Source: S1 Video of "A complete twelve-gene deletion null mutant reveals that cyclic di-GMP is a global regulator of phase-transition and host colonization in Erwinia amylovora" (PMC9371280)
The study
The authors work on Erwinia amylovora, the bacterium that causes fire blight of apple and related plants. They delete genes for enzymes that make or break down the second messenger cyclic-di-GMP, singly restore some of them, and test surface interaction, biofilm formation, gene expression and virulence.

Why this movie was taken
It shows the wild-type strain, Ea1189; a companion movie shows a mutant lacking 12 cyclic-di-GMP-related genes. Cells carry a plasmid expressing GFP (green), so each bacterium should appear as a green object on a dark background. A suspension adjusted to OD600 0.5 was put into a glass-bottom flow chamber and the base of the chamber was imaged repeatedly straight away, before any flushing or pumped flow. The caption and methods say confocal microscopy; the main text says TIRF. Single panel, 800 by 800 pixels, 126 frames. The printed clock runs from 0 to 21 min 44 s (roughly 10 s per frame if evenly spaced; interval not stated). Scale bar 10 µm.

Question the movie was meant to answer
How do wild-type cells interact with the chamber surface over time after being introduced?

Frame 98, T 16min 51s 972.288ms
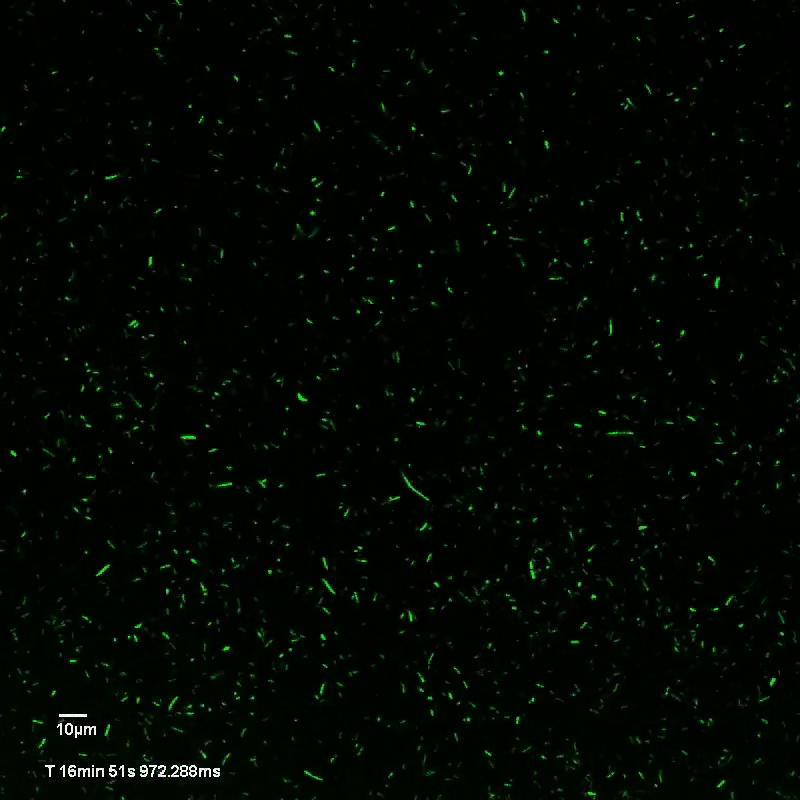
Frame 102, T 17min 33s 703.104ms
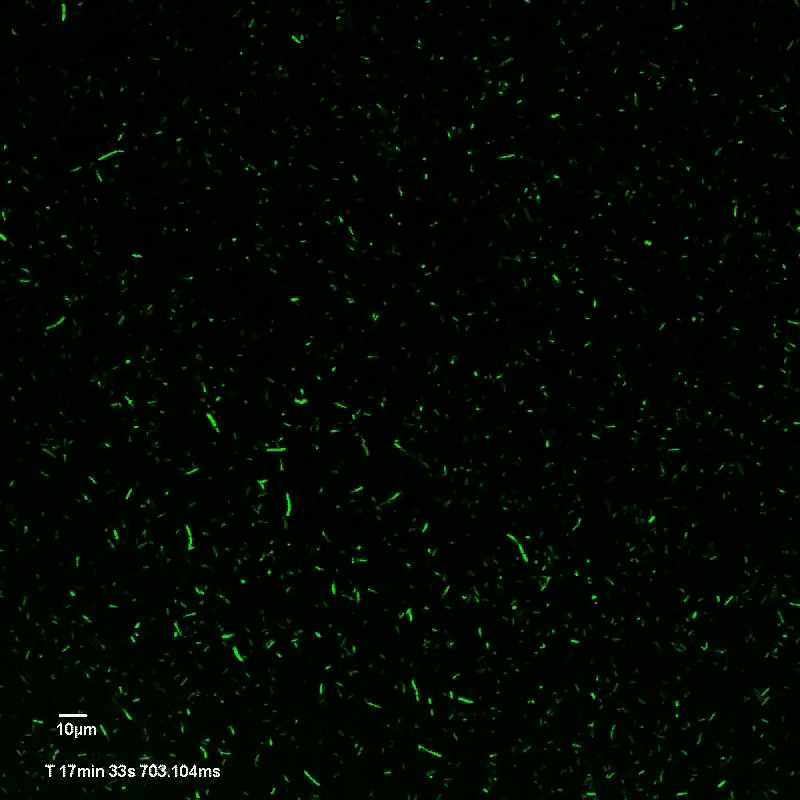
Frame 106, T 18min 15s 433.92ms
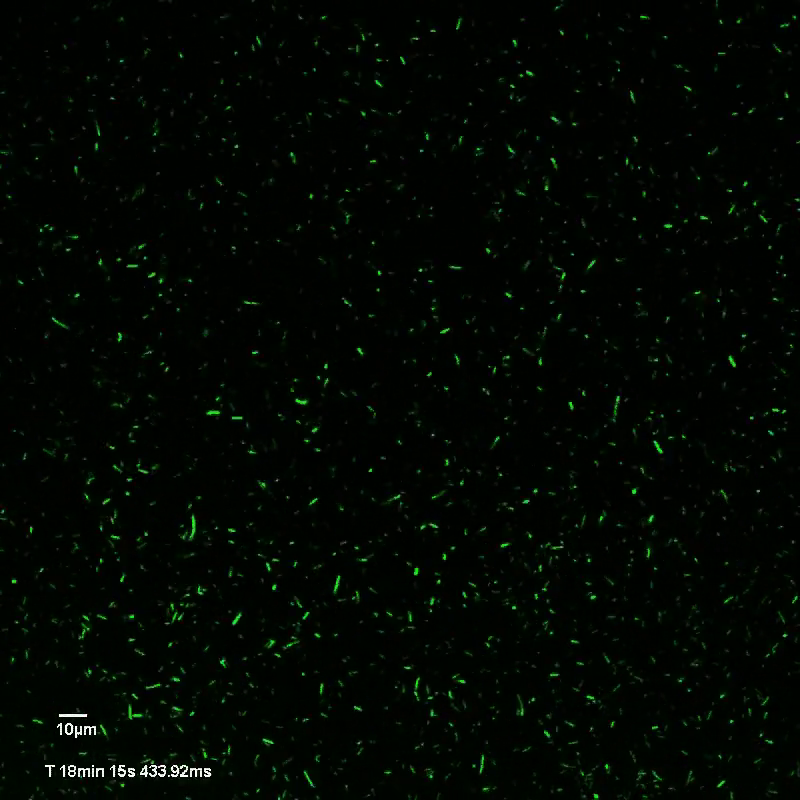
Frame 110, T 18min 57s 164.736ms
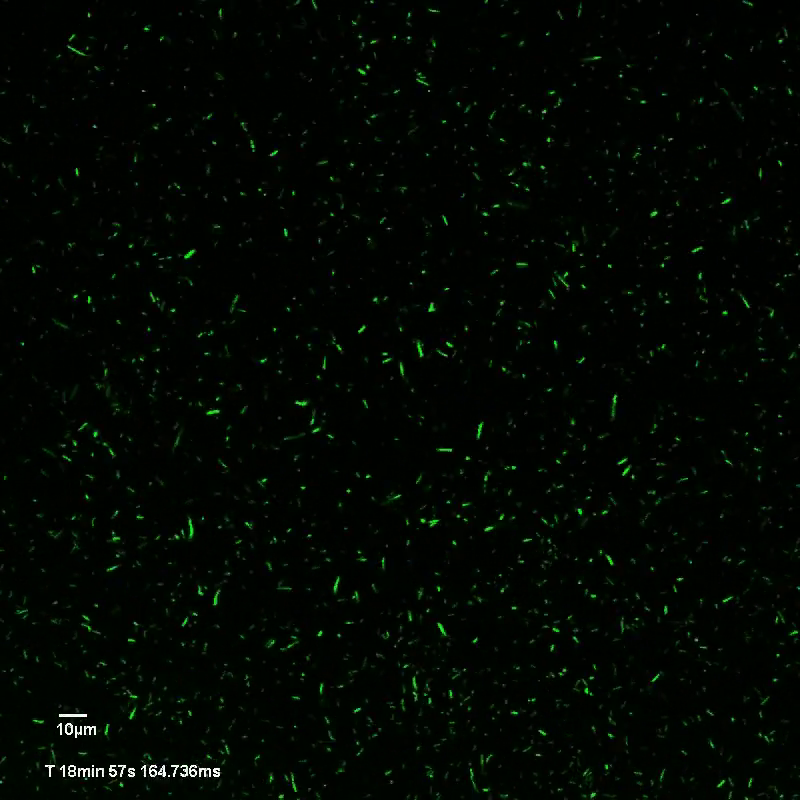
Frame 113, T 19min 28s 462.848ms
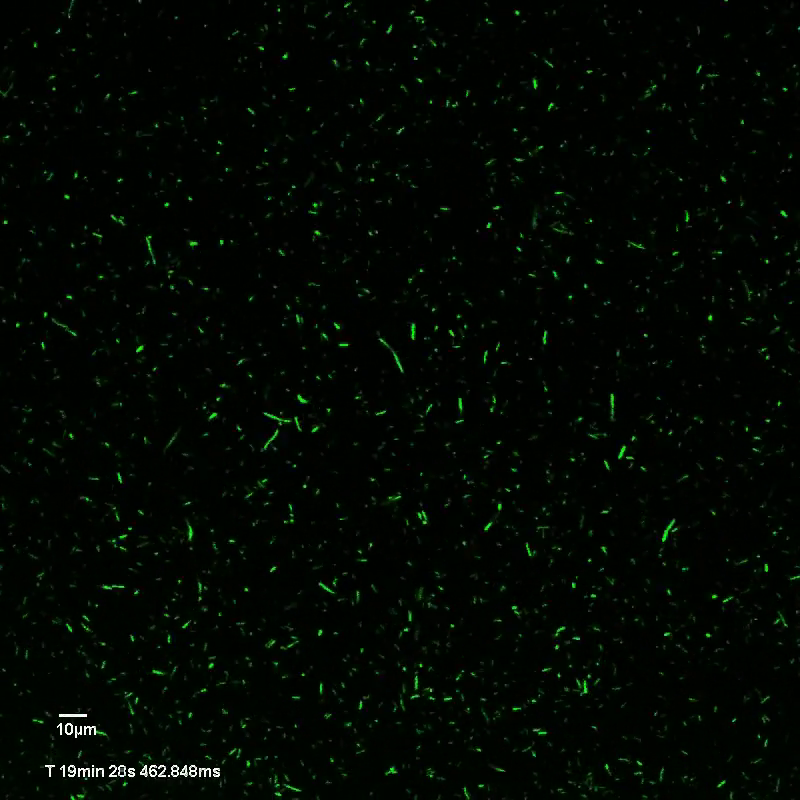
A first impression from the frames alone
Several long, loosely held cells creep in the same direction at similar slow speeds, suggesting a shared weak flow rather than independent wandering. Seen: the curved cell near centre (frames 97-102), a second long cell below and right of it (about 101-104), the 12 µm curved cell (117-119) and the roughly 15 µm cell near centre (113, 115, 119, 121) all shift toward the top of the field with little sideways movement. By eye the speeds are mostly about 0.2-0.4 µm/s. The notes treated the 15 µm object as a cell that left and returned, but its positions fall close to one steady path, so it may be one cell rocking while being carried. Fixed holders do not move, so stage drift is excluded. Inference: the nominally unflowed chamber may have a slow residual current. Over 20 min, such a current would cross a field of this size and could help explain why the crowd filled from the lower part upward. Alternatives are coincidence among few cells, mistaken identity, or slow propulsion along the surface.

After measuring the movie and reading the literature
Loose bacteria drift together in an unflowed chamber
In one movie of a chamber with no pumped flow, loosely held fire-blight bacteria of every size tend to creep the same way at about 0.1 to 0.2 micrometres per second while stuck cells stay put, most simply because a faint current carries them, although no test of the fluid itself exists.

The first reader saw a few long wild-type Erwinia cells creeping toward the top of the field and proposed a weak shared current. The creeping is real and more general than four cells, but its cause is untested: no beads, killed cells, sealed chamber or second wild-type movie exists.

The named cells move upward at roughly 0.2-0.3 µm/s. The second also travels left and swings round, so 'little sideways movement' is too tidy. The 15 µm object fits one drifting, rocking cell, though its identity is unproved where it fades.

Counting everything not anchored gives 345 separate moving tracks: 166 up, 41 down, 138 sideways. Shuffled frames yield 5-14 tracks and no preference. A second method, correlating whole frames, is biased upward in 98 of 105 pairs and in nine of nine regions. Fixed cells stay put. Short, medium and long objects all take part, at about 0.12-0.16 µm/s, without decay. The motion is not smooth: apparent speed falls with longer lags, and a strict constant-speed tracker fails.

What moves them? Cells lying across the drift go up 26 to 0, those lying along it 18 to 5, and long ones turn freely. That suits objects being carried better than rods pulling or swimming along their own axis. A slow residual current is the best explanation, at about 70%. Two checks gave it no help: variations in drift were not shared between halves of the field, and bright and dim objects moved alike, so no speed gradient with height is shown. The source of any current is a guess.

The suggestion that this current filled the field from below fails on timing. In 10-12 minutes it covers about 90-115 µm, yet the top of the 286 µm field was already being populated, with counts rising in every band. Cells must land from above. A tilted focal plane could explain the early gradient but was not tested.

The mutant movie shows no consistent drift, but has three moving chains in 248 frames and a weak late downward bias. It cannot separate 'no current' from 'no loose cells to reveal it'.

The passages read describe cells arriving and attaching, not drifting; the attachment figures are endpoints. Flat-lying cells moving downstream at similar speed are known under imposed flow (PMC12393216). What is left is modest: this 'no-flow' movie contains gentle common transport.

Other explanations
1. Type IV pilus creeping with a shared direction (about 10%). For: plausible speed; hofC is low in the mutant, which shows no consistent drift; slow, jittery motion. Against: 26 of 38 crosswise cells go up and none down; no known cue. Untested: no hofC-mutant movie; the 12-gene mutant gives only 3 moving chains.
2. Flagellar activity of surface-trapped cells biased by weak flow or chirality (about 10%). For: wobble, sideways tracks. Against: free swimming would be tens of µm/s; no significant rotation handedness (14 vs 8).
3. Sliding down a tilted slide (about 5%). Against: bacterial settling is about 0.1 µm/s or less (established knowledge), so its along-slope part is too small; tilt unknown.
4. Stage or focus drift (about 2%): fixed cells stay put.
5. Chance or mistaken identity (<1% for the population: 166/41, shuffles flat; still possible for the 15 µm object).
6. Raster-scan distortion (about 2%): alters shape, but cannot give displacement growing over 6 frames.

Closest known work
Nearest: PMC12393216 (opened in passages). Thermus thermophilus under pumped flow: standing cells crawl upstream by type IV pili at 17 µm/min (0.28 µm/s), flat cells go downstream at about 9 µm/min (0.15 µm/s). Same: slow shared creep on glass at like speed. Differs: imposed strong flow (0.16 Pa), 70 °C, known flow direction.
PMC6274349 (opened in passages): filamentous E. coli in controlled shear, most carried along and aligned with flow; a few cross it. Differs: imposed flow.
PMC9476585 (opened in passages): hydraulic flow in liquid films carries non-motile cells. Same principle; different device and species.
PMC3683016 (opened in passages): pilus-tethered E. coli shifted by shear; tethered, imposed flow.
PMC7275075, PMC10470941 (opened in passages): flow-controlled colonisation; asymmetric near-surface swimming directions. Neither reports this in passages read.
PMC9371280 (source, opened): same movie, drift not mentioned.
Searches gave no Erwinia case. Left as new: only that this particular nominally unflowed movie contains a measurable common drift.

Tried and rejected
Strict 5-frame chains (2.5 px tolerance) found almost no movers (1 of 221 chains) although drifting cells are plainly visible; that null was discarded as insensitive, but it also shows that the motion is not smooth. The looser 4-frame version's 189/44 counts overlapping chains, so its z of 9.5 is inflated; merged tracks replace it. Its first shuffle was smaller (9 up, 5 down); five full-range shuffles were added. Shared fluctuation between field halves: none. Rotation handedness: 14 vs 8 movers, not significant. Brightness as a proxy for height: no difference. Power check: 12 of 12 wild-type windows with about 26 objects show the bias, but mutant objects seldom move while visible, so its negative is not decisive. Drift as cause of filling: rejected on timing.

